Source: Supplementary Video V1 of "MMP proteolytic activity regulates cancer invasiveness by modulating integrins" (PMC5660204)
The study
The authors culture human cancer cell lines (MCF-7, MDA-MB-231, HT-1080) on collagen I-coated polyacrylamide gels of different stiffness and test what the broad-spectrum MMP inhibitor GM6001 does to the cells' physical properties.

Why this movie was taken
It is the untreated condition for MDA-MB-231 cells in a random 2D motility experiment; companion movies show cells with DMSO (vehicle) or GM6001. Cells sit sparsely on a stiff gel (4.6 kPa) and were filmed after 8 h of culture, every 10 min for 3 h (19 frames), with a 20x objective. Single panel, greyscale transmitted light (it looks like phase contrast; the paper does not say), no fluorescent marker. The coloured dots and lines are an overlay, most likely from the manual tracking in Fiji-ImageJ used to measure cell speed; each colour is reused for several cells and reports no molecule. Scale bar 50 µm. No clock is printed.

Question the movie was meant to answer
How do untreated MDA-MB-231 cells behave on a stiff collagen-coated gel over 3 h, and how far and how directly does each tracked cell move, if at all?

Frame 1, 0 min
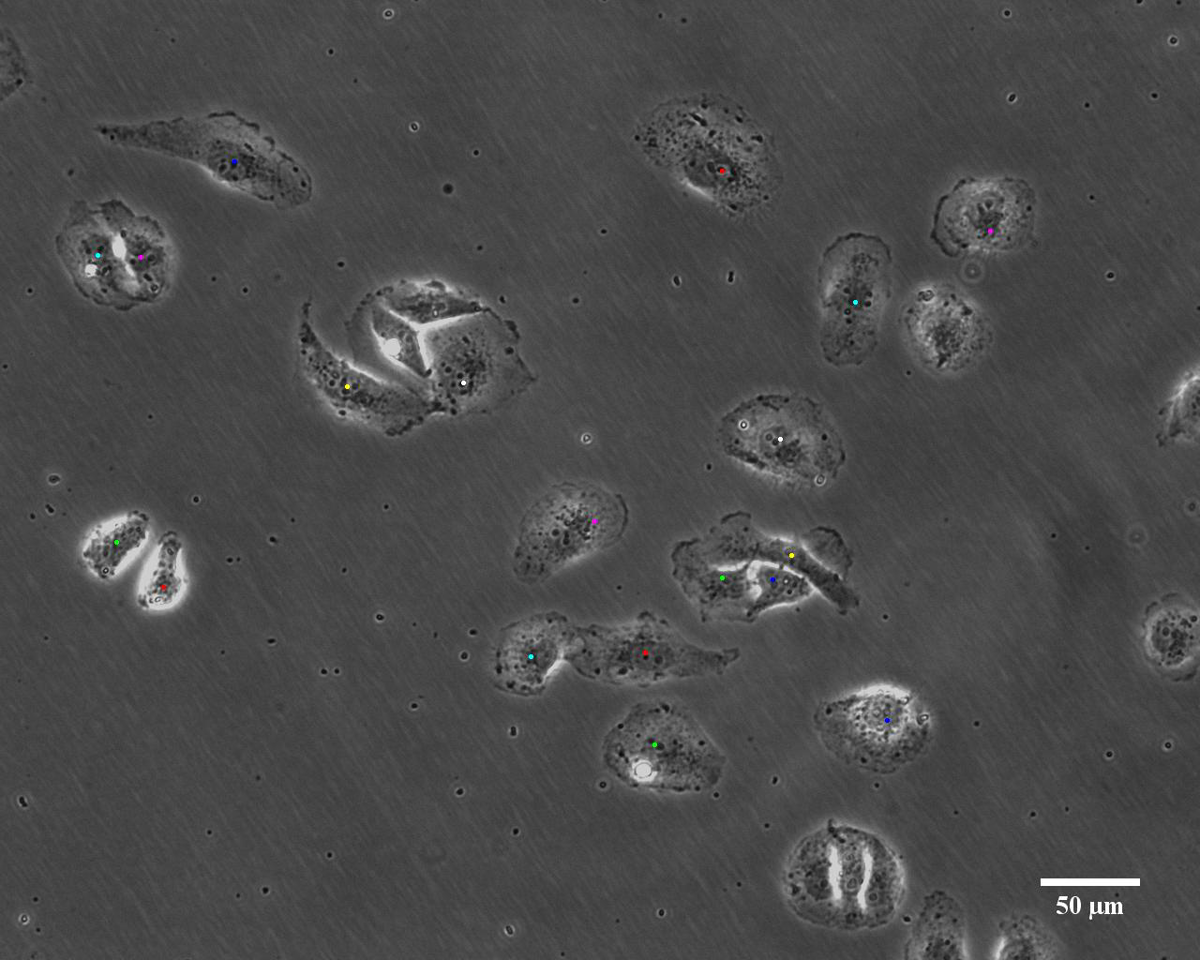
These are MDA-MB-231 cells, an invasive, mesenchymal-like human breast cancer line, gripping a stiff collagen I-coated gel. From other work, such cells bind collagen through integrins such as α2β1. Actin polymerisation pushes out a thin lamellipodium, new adhesions anchor it, and myosin II pulls against the gel and retracts the rear. A stiffer gel generally supports stronger adhesions and greater spreading. MMPs cut collagen and cell-surface proteins, but on a flat surface no matrix barrier blocks the cells, so any MMP effect on motility would probably act through adhesion or contractility. This untreated condition supplies the baseline.

After 8 h the cells are attached and mostly well spread, flat and dark with granular cytoplasm and ruffled margins, but they differ in polarity. Some are broad and rounded with no obvious front. One is about 110 µm long, with a wide body and a tapering tail, as expected of a polarised migrating cell. Two neighbouring cells are compact and bright-edged, so thicker and less spread. Several cells sit in pairs or small groups with bright, thick borders between them; some may be recent daughters, but chance contact is equally possible. The tracking marks show only starting positions, so shape hints at direction but movement is still unproven.

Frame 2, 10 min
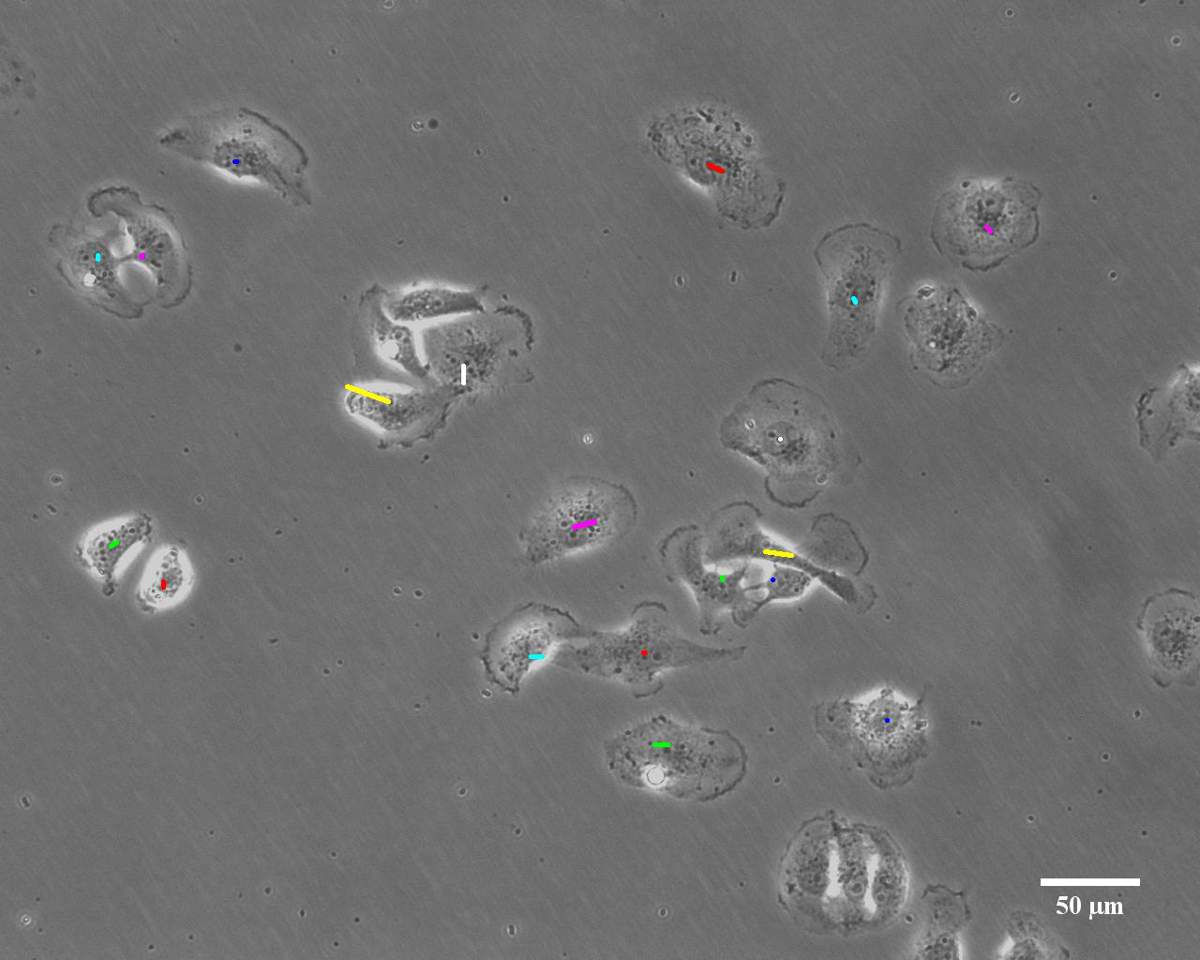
The cells are remodelling their edges faster than they are moving. The long cell with the tapering tail pulls that tail in by about 30 µm, yet its nucleus barely shifts. Rear adhesions have probably released under myosin II tension, shortening the cell without yet advancing it. In the crescent-shaped cell beside the cluster, the nucleus does travel, about 20 µm: its long tail collapses into a thick, bright-edged rear while its ruffled opposite margin stays spread.

Elsewhere, smooth, thin lamellipodia spread outward, probably driven by Rac- and Arp2/3-dependent actin branching. The left cell of the touching pair becomes a fan facing away from its partner, while the partner pushes lobes from opposite sides and its nucleus stays put, as expected when protrusions compete. Focus and brightness also shifted, so outlines are safer evidence than texture. Some short tracks, such as the central cell's, run against its slight edge advance and may reflect mark placement.

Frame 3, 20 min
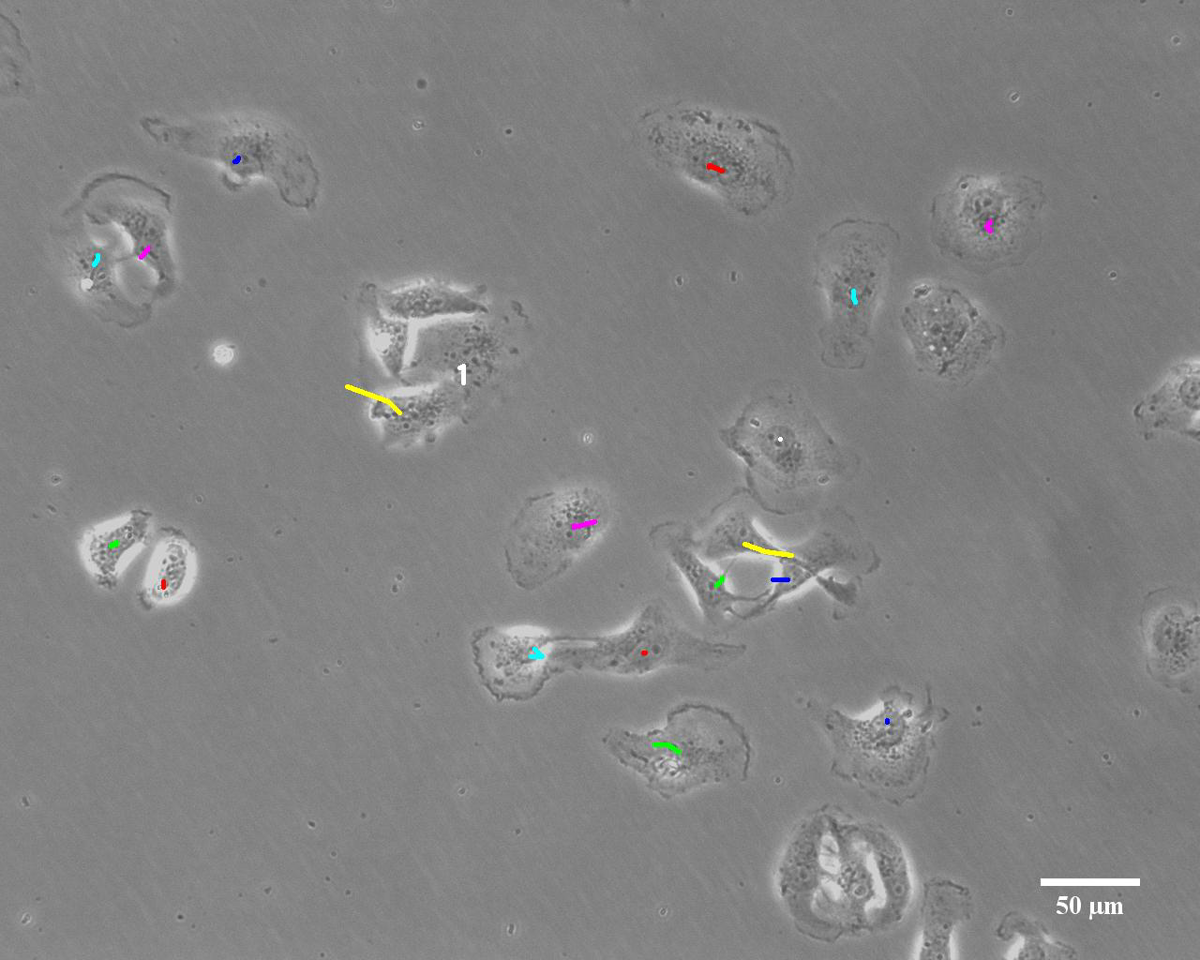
The cells are now choosing and re-choosing their fronts, so polarity changes faster than position. The oval cell below the touching pair breaks symmetry: one end narrows into a tail while the other opens into a broad fan, and its track lengthens slightly toward the fan. The central cell instead loses its former front and spreads from the opposite side. In the pair beside the long tapering cell, the right cell's lamellipodium swings about a quarter turn, although a thin bridge still joins the partners. The left cell of the touching pair also rotates its fan. Rac-driven actin assembly probably shuts down at one margin and restarts at another, with myosin II retracting the losing edge.

The crescent-shaped cell of the four-cell group keeps retracting its rear, by about 12 µm, but its track slows and bends. In the cluster near the centre, two cells move apart by roughly 7 and 11 µm, widening the gap while thin processes still span it. That suggests weak, stretchable contacts. The compact pair hardly moves. A small round body appearing in open space probably settled from the medium.

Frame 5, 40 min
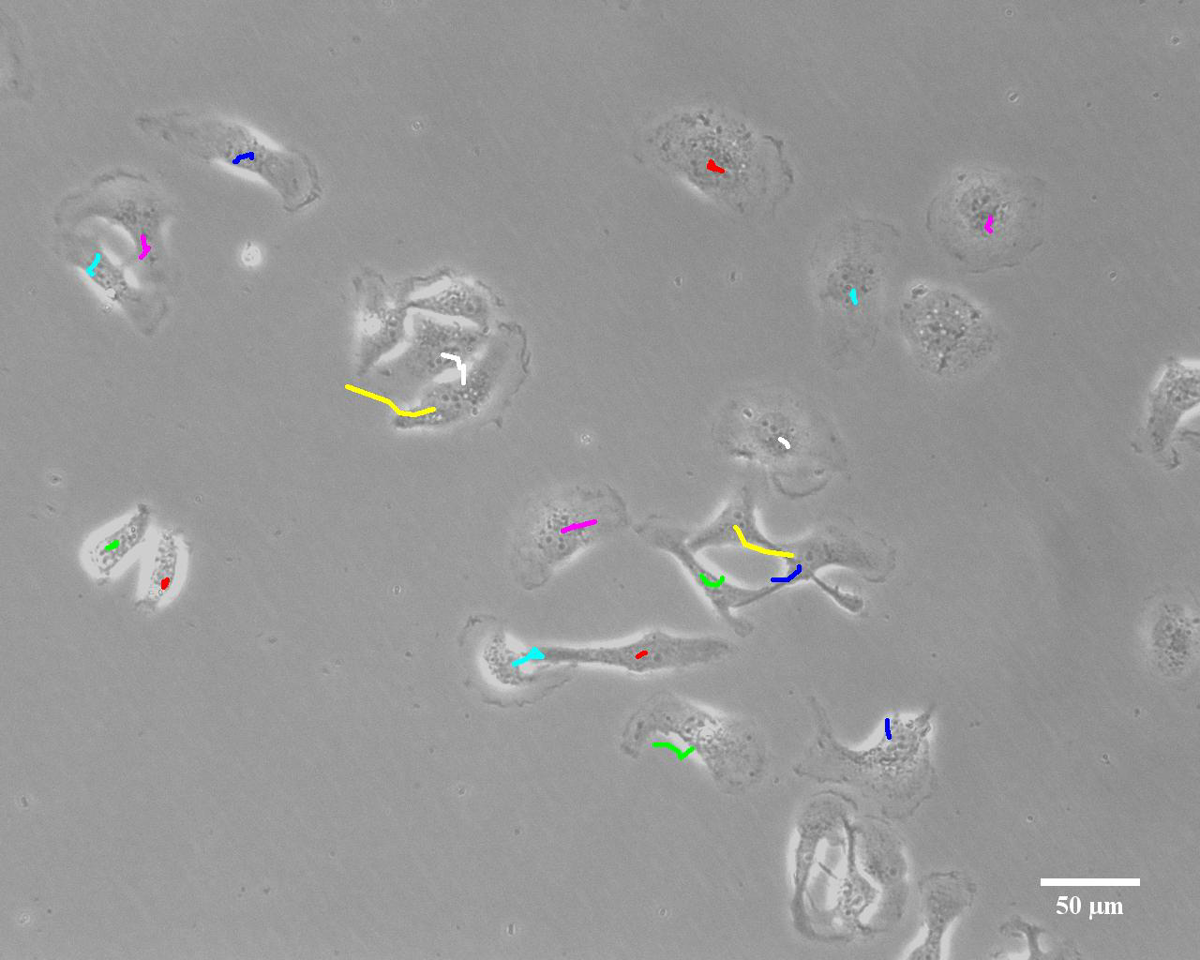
Neighbouring cells are now trading fronts, so contact appears to steer movement as well as each cell's own polarity. In the four-cell group, the mobile crescent-shaped cell narrows its rear and spreads a broad lamellipodium along the outside of the group, while its neighbour gives up that edge and shifts inward. The crawling cell has covered about 50 µm in 40 min with little wandering, unlike most others.

In the touching pair, the left cell becomes a crescent with its lamellipodium facing away and advances about 12 µm. Its partner loses its side lobe and becomes a spindle around a nearly stationary nucleus, as expected if tension through their contact holds it. Contact inhibition of locomotion is possible but unproven.

The formerly fan-shaped cell withdraws its tail by 30 min, then reopens lamellipodia at both ends by 40 min, so its polarity does not last. The small round body drifts about 50 µm without spreading, consistent with a loose body.

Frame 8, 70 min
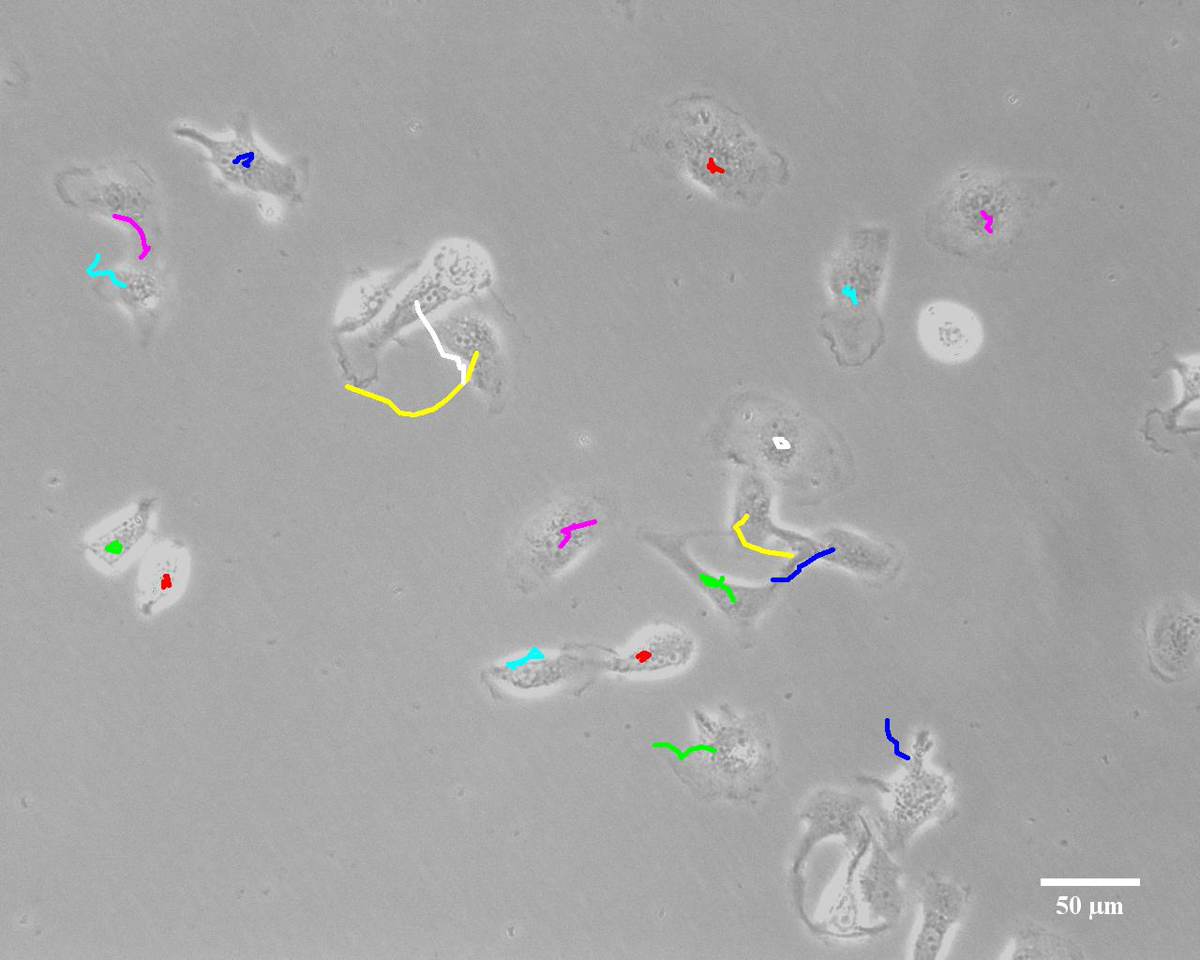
One untracked cell is probably entering mitosis. Still spread at 50 min, it pulls in by 60 min and is a bright, smooth sphere by 70 min, as when focal adhesions disassemble and RhoA-driven cortical tension rises. No blebbing points to death, but only division would prove it.

The four-cell group rearranges without dispersing. The crawling cell continues around its outside for about 35 µm, bringing its path to about 85 µm and net displacement to 67 µm. Its neighbour moves about 30 µm inward and away, opening a cell-free gap, yet all four members still touch, and one bulges into a thick, rounded body. The route is persistent but curved, so contact may be guiding it.

New contact forms beside the lower group: a tracked cell withdraws its broad margins into a tail and its front meets the group by about 60 min. The pair beside the long cell has pivoted from side by side to end to end. In the touching pair, the spindle partner withdraws both ends around a stationary nucleus, yet a thin bridge survives, so opposing pulls were probably balanced. In the central cluster, one cell advances about 20 µm away, while the process crossing it, probably its neighbour's trailing end, is resorbed. Several broad cells ruffle but barely travel.

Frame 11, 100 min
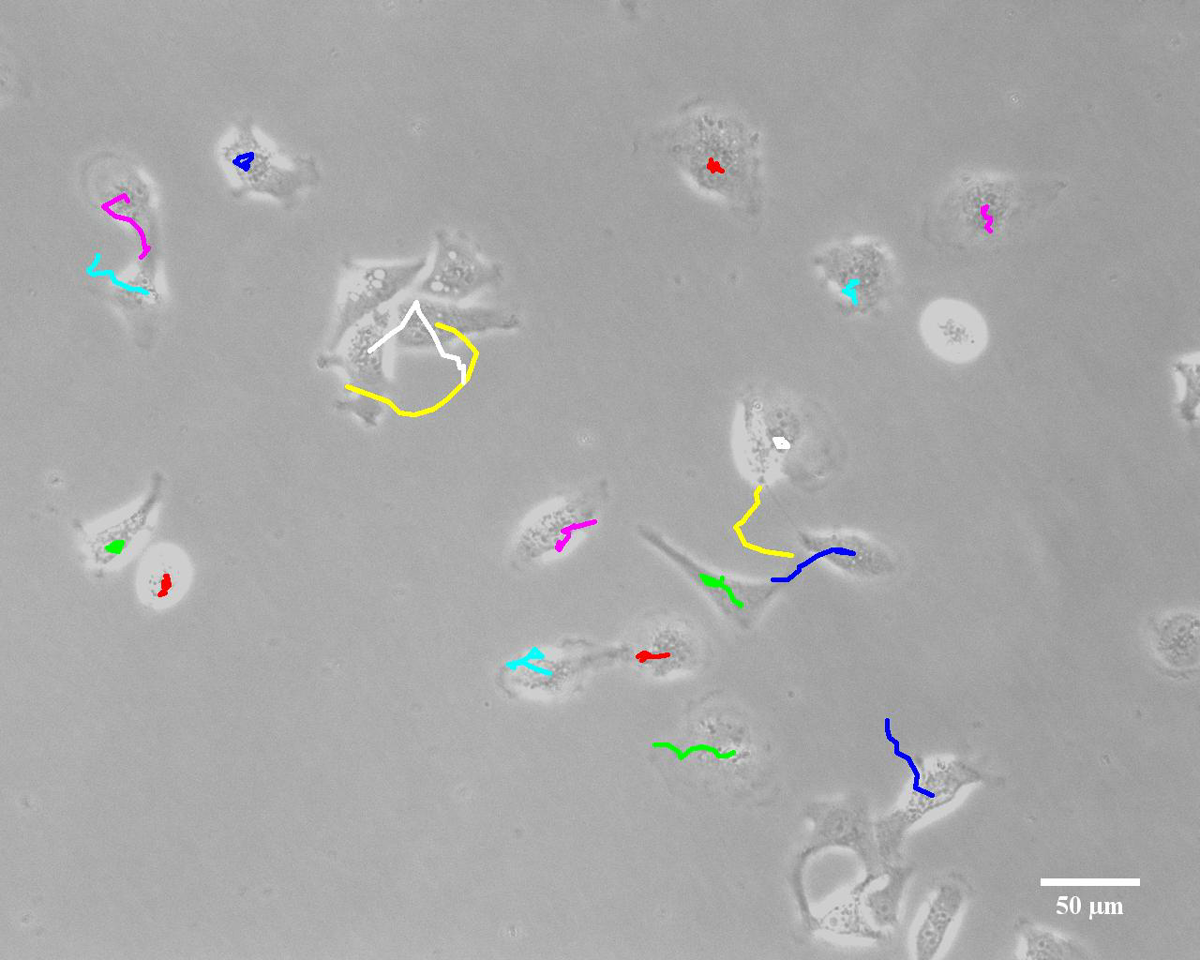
The four-cell group draws together again around its gap. Its mobile cell turns inward and trails a tapering tail: its path grows to about 110 µm while net displacement falls to about 55 µm. Its neighbour reverses sharply and travels about 33 µm outward along the group's opposite side. The group's bulging, rounded cell looks lobed at 80 min and flattens again by 90 min, so rounding can reverse within about 20 min. These cells are fast but not direct, and contact probably redirects them.

In the central cluster, one cell's long process is lost between 90 and 100 min, and its body ends up bright-edged against the broad cell, whose near margin is no longer spread. Release of stretched rear adhesions probably let it recoil forward. In the touching pair, the right cell respreads and moves away while the left reverses toward it, weakening the case for contact inhibition.

The suspected mitotic cell stays round, undivided. By 90 min one of the compact pair also becomes a smooth sphere, perhaps entering mitosis, though loss of adhesion remains possible.

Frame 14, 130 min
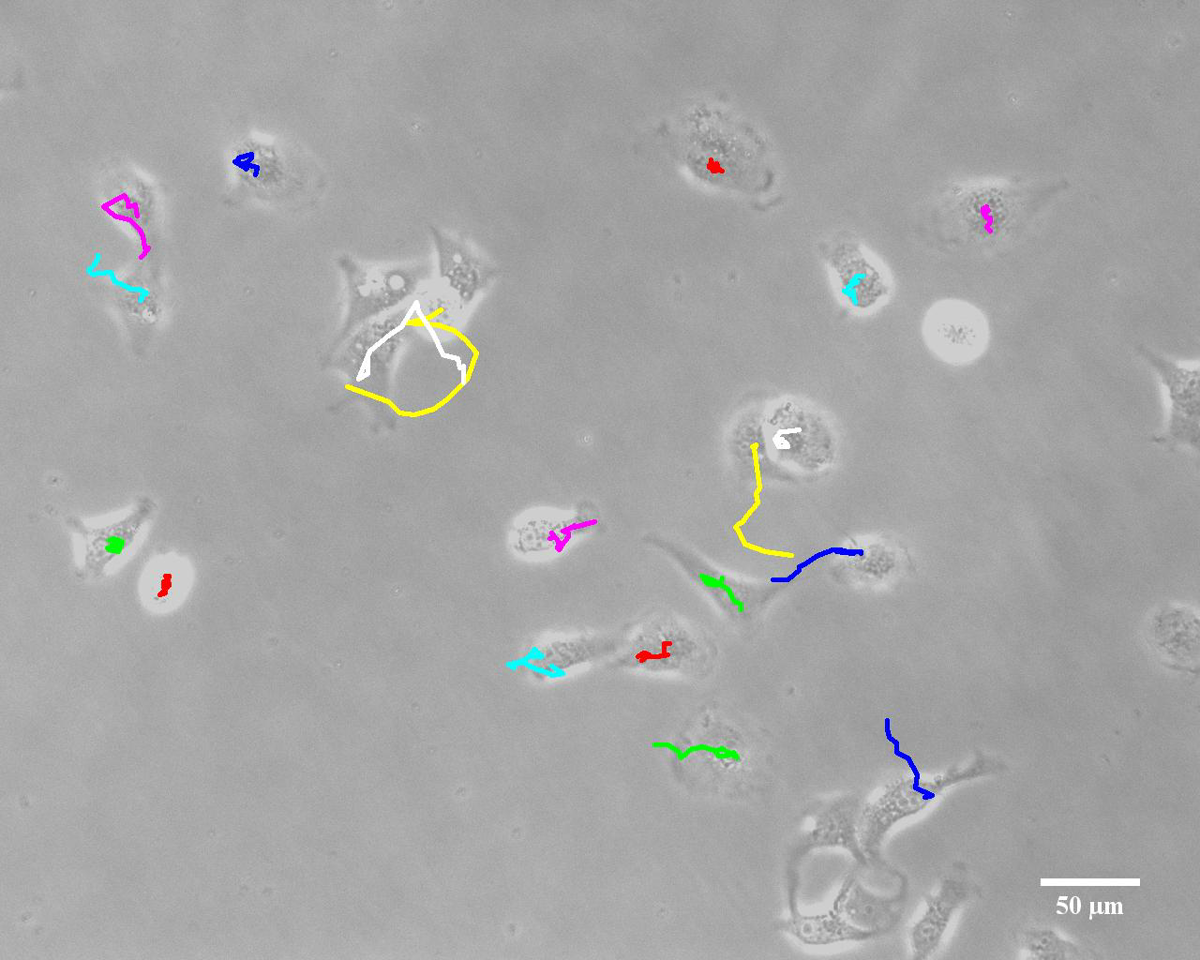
The four-cell group stays together, while its mobile cell travels without settling on a front. By 110 min it has moved about 15 µm further in among its neighbours and pulled in its long tail. It then becomes thick and bright by 120 min, reverses and is nearly spherical by 130 min. Its path reaches roughly 145 µm, yet net displacement is only about 60 µm, so it is fast but poorly directed. Its neighbour moves about 15 µm, then stalls.

In the central cluster, two touching cells exchange states: the cell that recoiled against the broad one flattens and spreads, while the broad cell contracts into a thicker, rounder body. Local shifts between Rac-driven spreading and myosin II contraction could explain this, perhaps prompted by contact. Beside the isolated sphere, a tracked cell also contracts into a thick oval by 120 min.

The touching pair closes its gap, further weakening contact inhibition as the explanation. The tracked cell now touching the lower group stretches a long process outward with little net travel. The isolated sphere and the rounded compact-pair cell remain undivided; the first has been round for about an hour, so mitosis is still plausible but unproven.

